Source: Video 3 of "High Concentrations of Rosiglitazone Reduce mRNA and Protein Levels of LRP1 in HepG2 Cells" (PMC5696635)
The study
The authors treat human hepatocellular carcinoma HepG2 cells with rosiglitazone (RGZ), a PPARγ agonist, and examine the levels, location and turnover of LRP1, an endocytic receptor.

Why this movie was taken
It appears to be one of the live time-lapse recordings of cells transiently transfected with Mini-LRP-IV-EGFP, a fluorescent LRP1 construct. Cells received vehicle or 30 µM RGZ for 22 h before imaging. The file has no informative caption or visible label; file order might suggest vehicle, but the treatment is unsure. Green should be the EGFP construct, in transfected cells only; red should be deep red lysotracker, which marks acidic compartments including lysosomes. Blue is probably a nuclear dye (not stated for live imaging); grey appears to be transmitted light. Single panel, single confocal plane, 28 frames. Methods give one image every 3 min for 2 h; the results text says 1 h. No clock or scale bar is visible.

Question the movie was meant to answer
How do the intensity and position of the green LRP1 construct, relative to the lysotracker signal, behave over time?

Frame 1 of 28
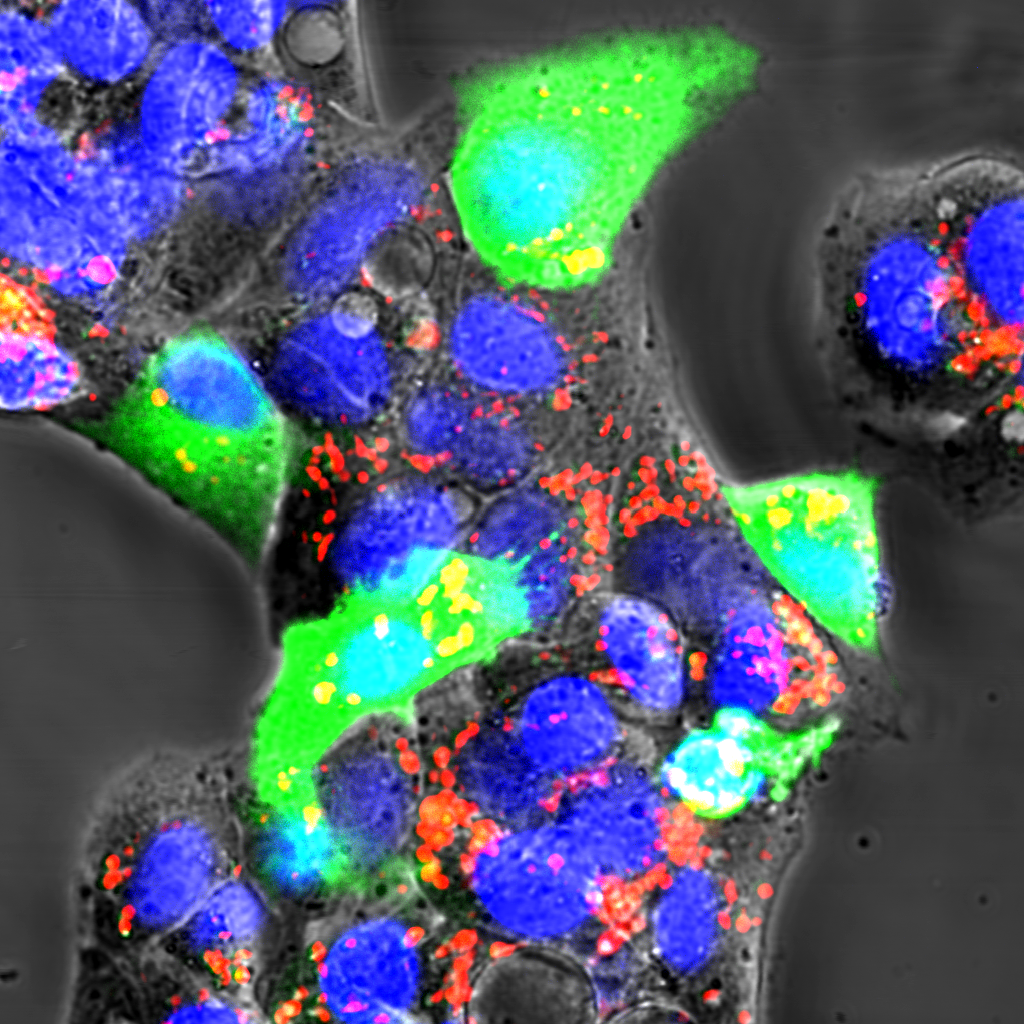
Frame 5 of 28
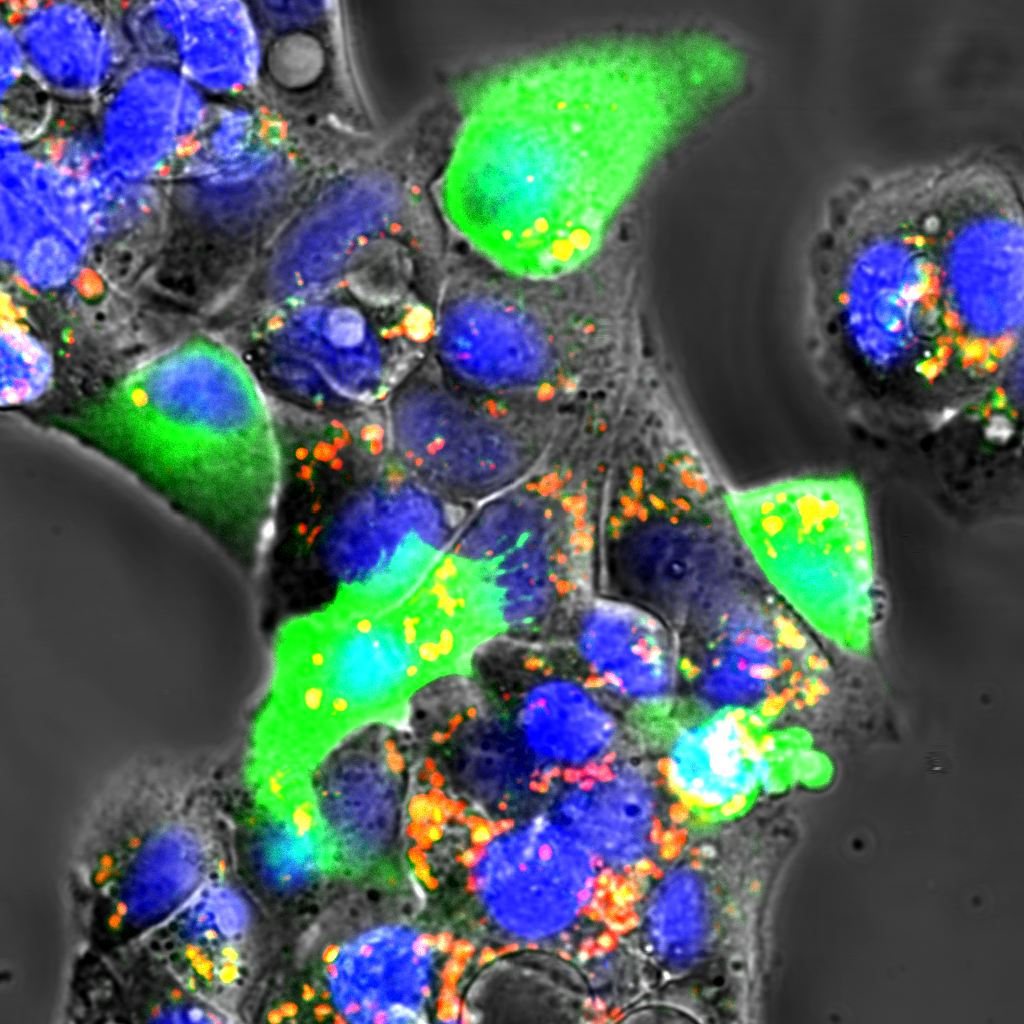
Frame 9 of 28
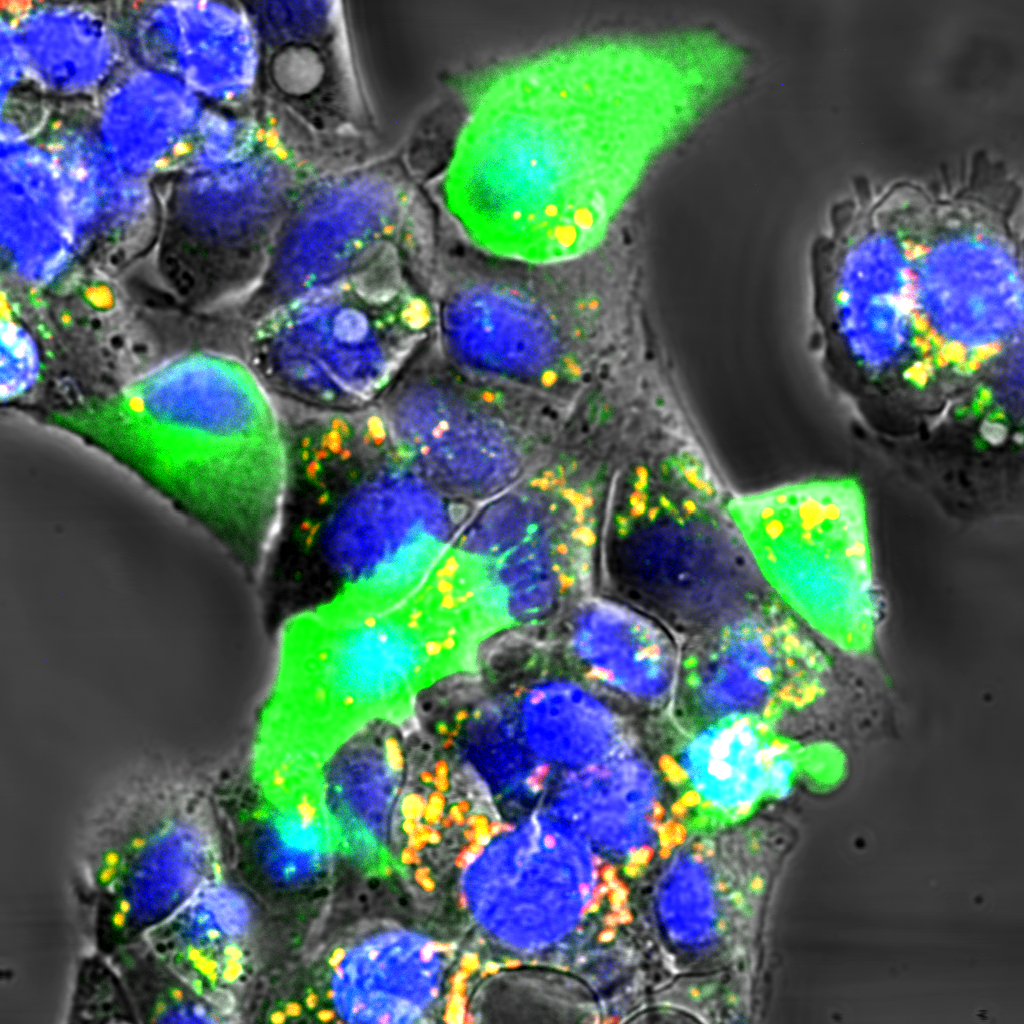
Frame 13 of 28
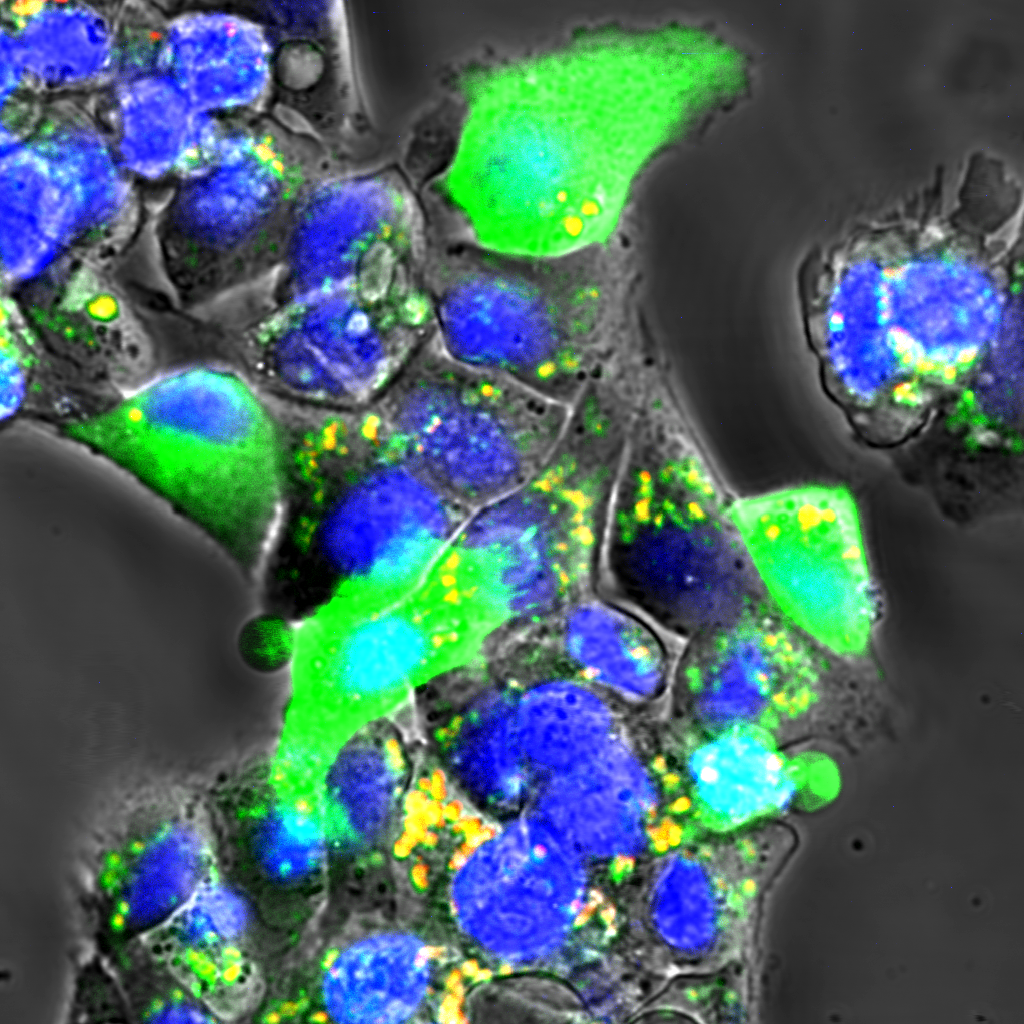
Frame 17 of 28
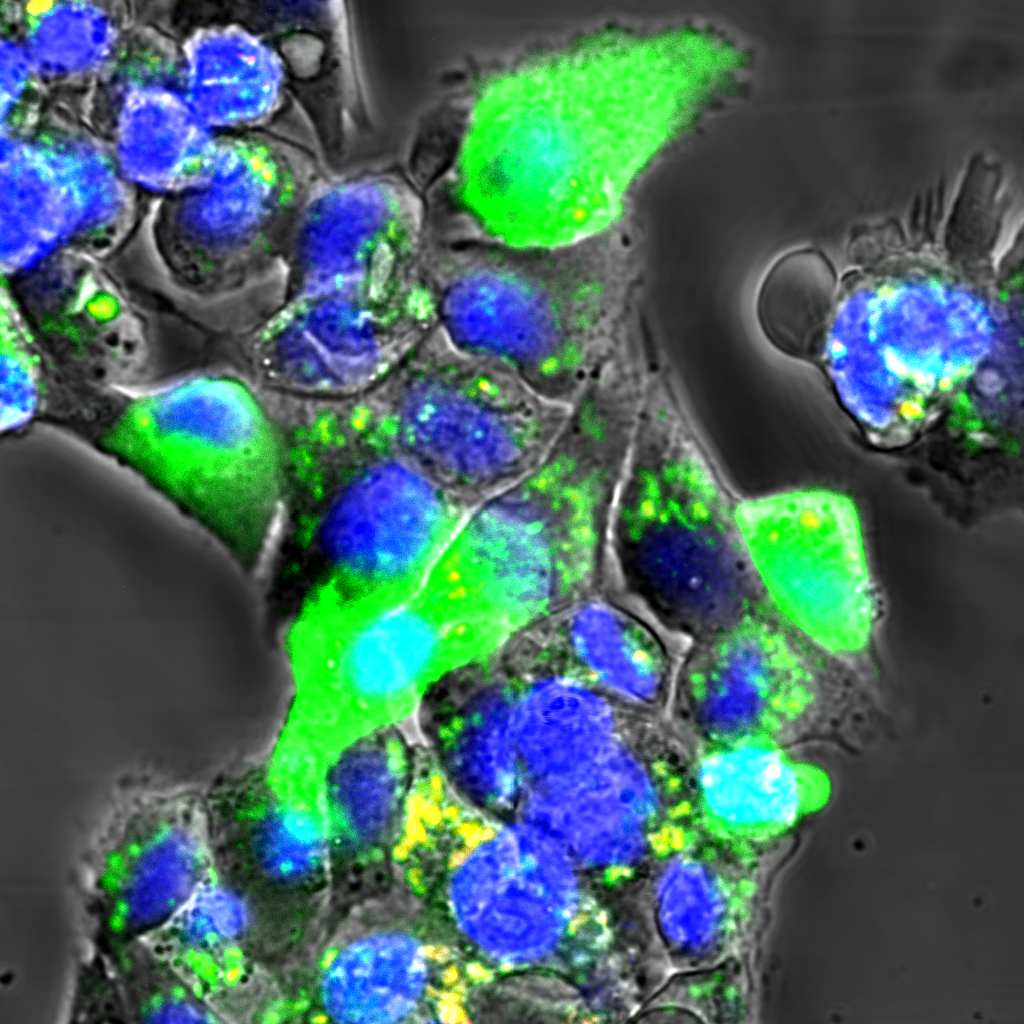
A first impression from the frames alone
Two rounded compartments between neighbouring HepG2 nuclei shrink and collapse without rupturing. Seen: the larger clear compartment is round in frames 1-5, crumpled by about frames 8-11, oval by 13-15, slit-like by 17-21 and no longer distinct by about 25. The smaller sphere over the lower nucleus shrinks stepwise and is gone by about frame 17. The curved nucleus rounds up as the large compartment collapses, and the pair contracts into one rounded outline. Green-channel puncta line the slit. Known: HepG2 cells can form bile-canaliculus-like lumens between cells and large vacuoles. Inference: this may be an apical lumen or vacuole emptied by the contractility that drives blebbing elsewhere. If so, the stress also reaches internal surfaces, and this pair could be a built-in volume and contractility reporter. Entosis and a focus change are alternatives. The earlier notes do not mention this.

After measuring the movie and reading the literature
Clear round compartments shrink in living HepG2 cells
In two movies of liver cancer cells, all six bright, clear round compartments whose outlines could be followed became smaller while being filmed, including the reported pair; loss of fluid is the likeliest reading, but neither volume nor cause was tested.

What cannot be settled comes first. There is no z-stack, low-light control, volume dye or apical marker, and the attempted constant-size control failed. Volume loss, its cause and the identity of the compartments are therefore inferred.

The observation itself is sound. In one pair of HepG2 cells the larger clear compartment falls from 4071 to 705 px² by frame 19, turning from a circle to a slit; the smaller falls from 1619 to 308 px² by frame 13 while staying circular. A tracker that carries its own outline forward agrees, and so does a separate fit of the small sphere's rim. Drift is small and global sharpness shows no matching trend. Transmitted light is not optically sectioned, which makes a simple shift of plane less likely, though the latest outlines are faint.

The first reader treated this as peculiar to the pair. It is not: 6 of 6 bright clear compartments that could be outlined become smaller, four in Video 3 and two in Video 4. These were picked because they could be seen, and two fields are not a survey. Three others could not be measured: one lies partly outside the frame, one is cut by the border and shows no trend, and a dark one in Video 4 has weak edges. A dark space in Video 4 even becomes more obvious late. Figure 4C identifies Video 3 as control and Video 4 as rosiglitazone, so the drug is not required.

The five interiors sampled show no lysotracker. A sphere that remains circular as it dwindles is most simply losing fluid. For the large compartment, contraction of the pair may add flattening, and a canaliculus closing by myosin, as seen in other hepatic cells, remains possible. The late blue crescent can be overlap or entosis, which does occur in HepG2, but the clear spheres do not look like cells.

Both live fields bleb and round up. Stress during imaging is a plausible shared cause, yet shrinkage begins by frames 3-5 and no order or dose was tested; ordinary vacuole resolution is also possible. The green puncta near the slit are not evidence for LRP1 there, because green rises and red falls through largely untransfected areas; dye conversion is plausible but unproved.

The searched text, Figure 4 and the supplement do not mention the compartments. Shrinkage of large vacuoles by water exit is known in macrophages. What remains is a modest new example, and not a demonstrated contractility reporter.

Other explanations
Percentages overlap because they refer to different parts. 1) Canaliculus-like lumen emptied by actomyosin (first reader), about 20%, for LARGE alone: for, it lies beside two nuclei, flattens in one direction and the pair contracts; against, SMALL stays circular and compartments elsewhere also shrink; no marker or inhibitor, so untested. 2) Focus or z movement as main cause, about 10%: for, cells round up, Video 4 loses sharpness (2.4 to 1.8), edge gradients weaken late; against, transmitted light is not optically sectioned (established optics), early and middle rims stay clear in Video 3, and its global sharpness has no matching trend. 3) Entosis, about 10%, for the final pair arrangement only: for, a crescent of dim blue beneath a rounded nucleus; against for the spheres, they are clear, and SMALL's blue excess (63-104) looks like overlap with a nucleus, which covers only part of it in f1. Overlapping cells fit equally. 4) Normal macropinosome-like resolution without stress, about 25%: known osmotic shrinkage of large vacuoles; the simultaneous change with blebbing slightly favours a shared cause but does not exclude this. 5) Filling by or fusion into an acidic compartment: no red enters the sampled interiors.

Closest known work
Nearest, opened in part: PMC9203271, macrophage macropinosomes shrinking by ion and water exit. Same: large clear vacuoles become smaller over minutes. Different: dextran-marked, tested channels, other cell type. Left as new: only that clear compartments of unknown identity shrink in two HepG2 recordings. PMC4867683, opened in part: HepaRG and primary hepatocyte canaliculi contract, and some drugs constrict them through ROCK/myosin; differs by identified lumens and drugs. PMC10787830, opened in part: entosis in liver lines including HepG2, with crescent host nuclei; differs because the inner body is a cell. PMC5342458, opened in part: review of transient and irreversible vacuolization. PMC11543600, opened in part: photoblueing of red dyes; it cites Freundt 2007 on Lysotracker Red turning green (original not opened; a different dye). PMC9944300: search result only.

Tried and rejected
Constant-size control failed: the tracker left a lysotracker-positive granule for the cell edge, and a dark-ring fit alternated between 10-12 and 5 px; there is therefore no clean negative control for size. Left-edge compartment: 5240 to 4124 px² (f3-8), but part of the outline lies outside the image; discarded. Bottom compartment: rim width jumped between 55 and 173 px with no trend; discarded, and it does not support shrinkage. Dark Video 4 compartment: 3735 to 2292 px², with a jump to 4332 at f13 and weakening edges; discarded (all). Third Video 3 compartment after f19: the two trackers disagree (about 1100-1300 against 382-1076 px²), so values stop at f17. Fourth at left: measured only f1-7, then lost. Early-red to later-green spatial correlation was weak, 0.15-0.31; same-frame correlation peaked at 0.55, so dye conversion is not proved. Nuclear area near the pair was spoiled by merging. First script failed.

